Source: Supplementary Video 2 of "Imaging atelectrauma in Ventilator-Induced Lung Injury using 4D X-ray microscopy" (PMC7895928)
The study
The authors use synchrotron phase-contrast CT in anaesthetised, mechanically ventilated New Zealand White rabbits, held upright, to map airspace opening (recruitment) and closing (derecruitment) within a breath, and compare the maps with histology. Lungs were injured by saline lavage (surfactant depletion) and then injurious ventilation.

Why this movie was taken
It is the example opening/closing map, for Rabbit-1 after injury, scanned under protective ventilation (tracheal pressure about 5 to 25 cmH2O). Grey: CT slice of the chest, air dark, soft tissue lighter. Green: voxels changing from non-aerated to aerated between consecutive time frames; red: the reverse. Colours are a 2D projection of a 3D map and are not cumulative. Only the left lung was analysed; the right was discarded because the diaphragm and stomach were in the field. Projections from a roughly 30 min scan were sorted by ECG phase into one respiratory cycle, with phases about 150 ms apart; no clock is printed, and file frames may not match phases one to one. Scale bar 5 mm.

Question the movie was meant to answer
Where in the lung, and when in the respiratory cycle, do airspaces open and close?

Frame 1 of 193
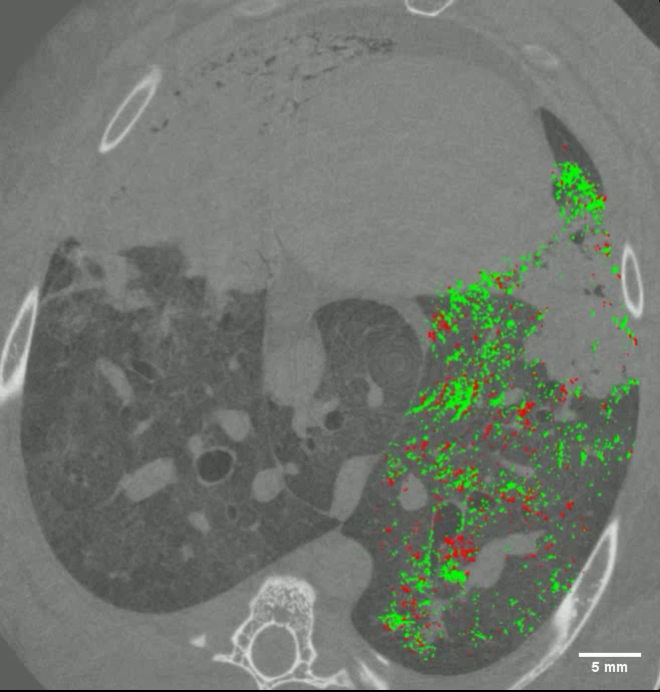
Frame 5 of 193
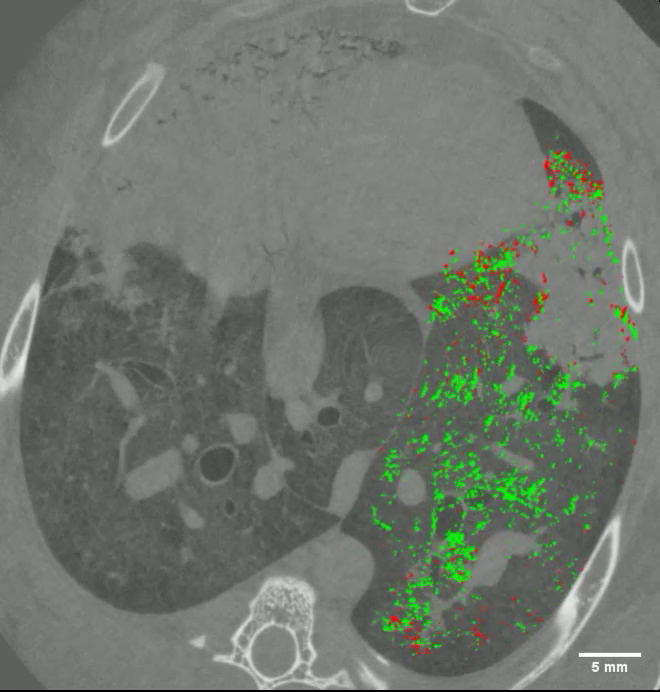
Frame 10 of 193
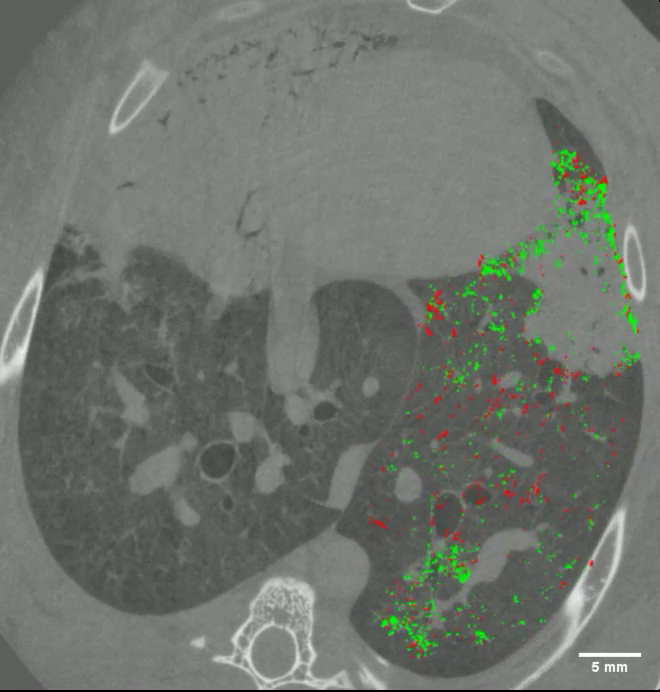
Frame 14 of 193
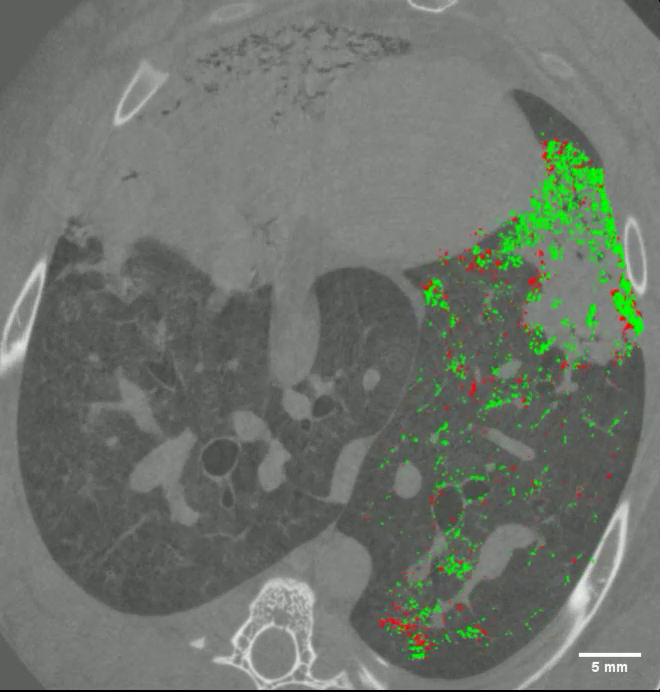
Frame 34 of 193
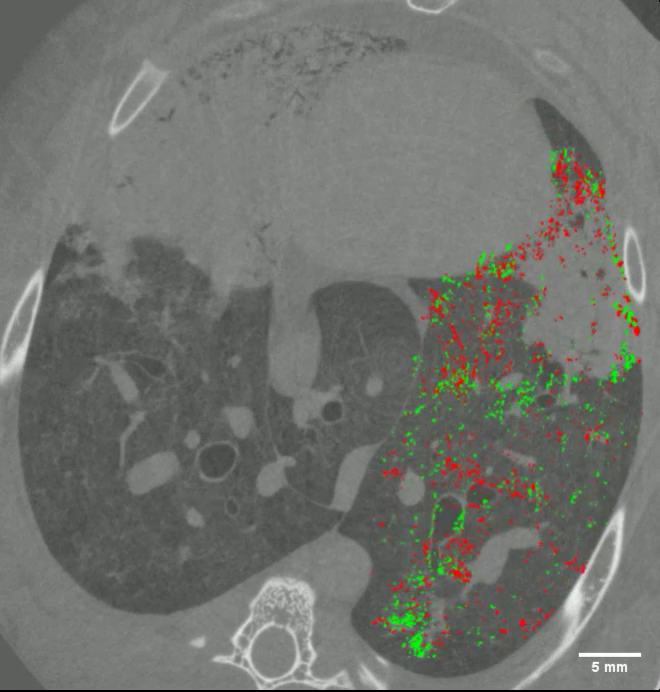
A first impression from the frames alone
Recruited tissue starts closing in the very next step, with no stable open interval. Seen: opening surges at 14 and 17, closing already dominates the same band at 22, and it becomes denser at 28. Known: opening pressure usually exceeds closing pressure, so recruited units should survive early deflation. Inference: closing this early implies either little hysteresis, with closing pressure near peak pressure, or a different process. Liquid advancing and retreating in flooded airspaces could make voxels gain and lose air without walls sticking and peeling. The two mechanisms would strain the epithelium differently. Without a pressure trace, a rapid early fall in pressure could also explain it.

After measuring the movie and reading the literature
Reopened lung closes gradually as pressure plunges
In one injured rabbit's averaged breath the map turns from opening to closing at about peak inflation, yet the CT images beneath it show the reopened strip keeping about three quarters of its regained air one step later and half after two, while published tracheal pressure was collapsing.

This rests on one averaged breath of one rabbit, and two decisive tests, alveolar pressure and an inspiratory hold, cannot be run. The first reader saw a strip of injured lung fill with green at frames 14-17 and with red at 22-28, and inferred near-immediate closing, hence little hysteresis or moving liquid.

The colour flip is real. The file is twelve phases looped. In 4 of 4 boxes tracked on an airway, green at frame 17 gives way to red at 22; in the core it falls from 87% to 3% while red rises to 65%. But each map shows the change from its own phase to the next, so frame 22 displays the most open lung with the coming loss painted on it.

Raw CT shows a slower loss. Gas in the strip goes .18, .22, .38 and then .32, .26, .16: 74% of the gained air remains after one step, half after two, 8% after three. Summing the paper's own 3D curves for the whole left lung gives a similar 85, 48 and 20%. There is no plateau, so 'no stable interval' is partly right, and by strict cut-offs only 40-53% of newly open area survives the first step. Thresholding makes the map look more abrupt than the air loss.

Fig. 5 supplies the missing pressure: near 27 cmH2O at about 910 ms, near 16 by 990 ms. Taking its points as interval mid-points, the strip held about 19% of its gain at 16.5 cmH2O going up and 74% coming down, meeting the reader's refutation test. This depends on timing. If images were 82 ms earlier, the first loss would fall at peak pressure and the phase-7 loop would vanish; that alignment even correlates best with pressure. Two steps after the most open image the result holds in 5 of 5 alignments: 49% kept against at most 9% at the same rising pressure.

A loop against tracheal pressure is not proof of tissue hysteresis. Alveolar pressure can lag in fast expiration (established knowledge), and right-lung area, which peaks at phase 7, removes the loop, while rib position keeps it. Liquid is untested: small airways spread as gas enters (r .83 and .92), suggesting expansion, but tissue sliding through the slice could mimic that, and histology is from another rabbit.

The switch is plotted in Fig. 5, with net closing after the peak also in 4 of 4 other injured rabbits. The paper discusses closing at high pressure and time dependence; opening above closing pressure is known in patients (PMC7579854). The likeliest account is ordinary expiration, sharpened by a difference map.

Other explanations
1) Little hysteresis, closing near peak pressure, band-wide: about 10%. For: net closing in the first post-peak map; the -82 ms alignment; loop absent against lung area. Against: half the gain remains at phase 8, when pressure is about 9-12 cmH2O under every alignment. Some units may well close high.
2) Liquid moving in and out as main cause: about 8%, untested. For: lavage model; paper mentions fluid-filled or sticky regions. Against: spacing of two small airways (about 11-18 px at rest, 26 px at phase 6) and their distance from the main airway (50-54 px to 60) rise with band gas, r=0.83 and 0.92 over 12 phases, suggesting expansion; through-plane motion could mimic this.
3) Map artefact (registration, sliding tissue, threshold) as main cause: about 5%. For: cut-off sensitivity and the lab-fixed ROI. Against: raw images visibly lose air and tracked ROIs agree.
4) Cardiac motion: about 2%. By design there are about two phases per heartbeat; same-parity pairs keep the result (phase 7 .32 vs 5 .22; phase 8 .26 vs 4 .18). But heart-border positions do not alternate cleanly, so parity is an assumption.

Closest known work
Nearest: PMC7895928 (opened), the source; it plots the opening-to-closing switch against pressure. Left over: only the retained-air curve of one strip (74, 49, 8%), a reanalysis detail.
PMC7579854 (opened, passages): 8 ARDS patients by EIT; opening pressures exceed closing pressures, both widely distributed. Same principle; slow PV curves, coarse pixels.
PMC13156363 (opened, passages): synchrotron review; restates pressure- and time-dependent R/D, finite opening/closing speed, tethering.
PMC6354046 (opened, passages): lavaged pigs, dynamic CT every 250 ms, collapse varies within a breath; coarser.
PMC6567926 (opened, passages): healthy rabbits, static PEEP steps, airspace number falls.
PMC10654632 (opened, passages): model with opening/closing pressures and trajectory speeds.
PMC3528404, PMC4797739: search summaries only.

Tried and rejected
Later loops as repeats: same data. Lab-fixed ROI: swamped by motion. Single dorsal-lung grey value and sternum as volume proxies: noisy (18, 22). First soft-tissue reference box misplaced (10), moved (14). Backward map assignment: rejected by correlation (18). Using Fig. 4b to fix the peak phase: different slice level (41, 42). Per-voxel fate from overlays not attempted, because they are 3D projections.

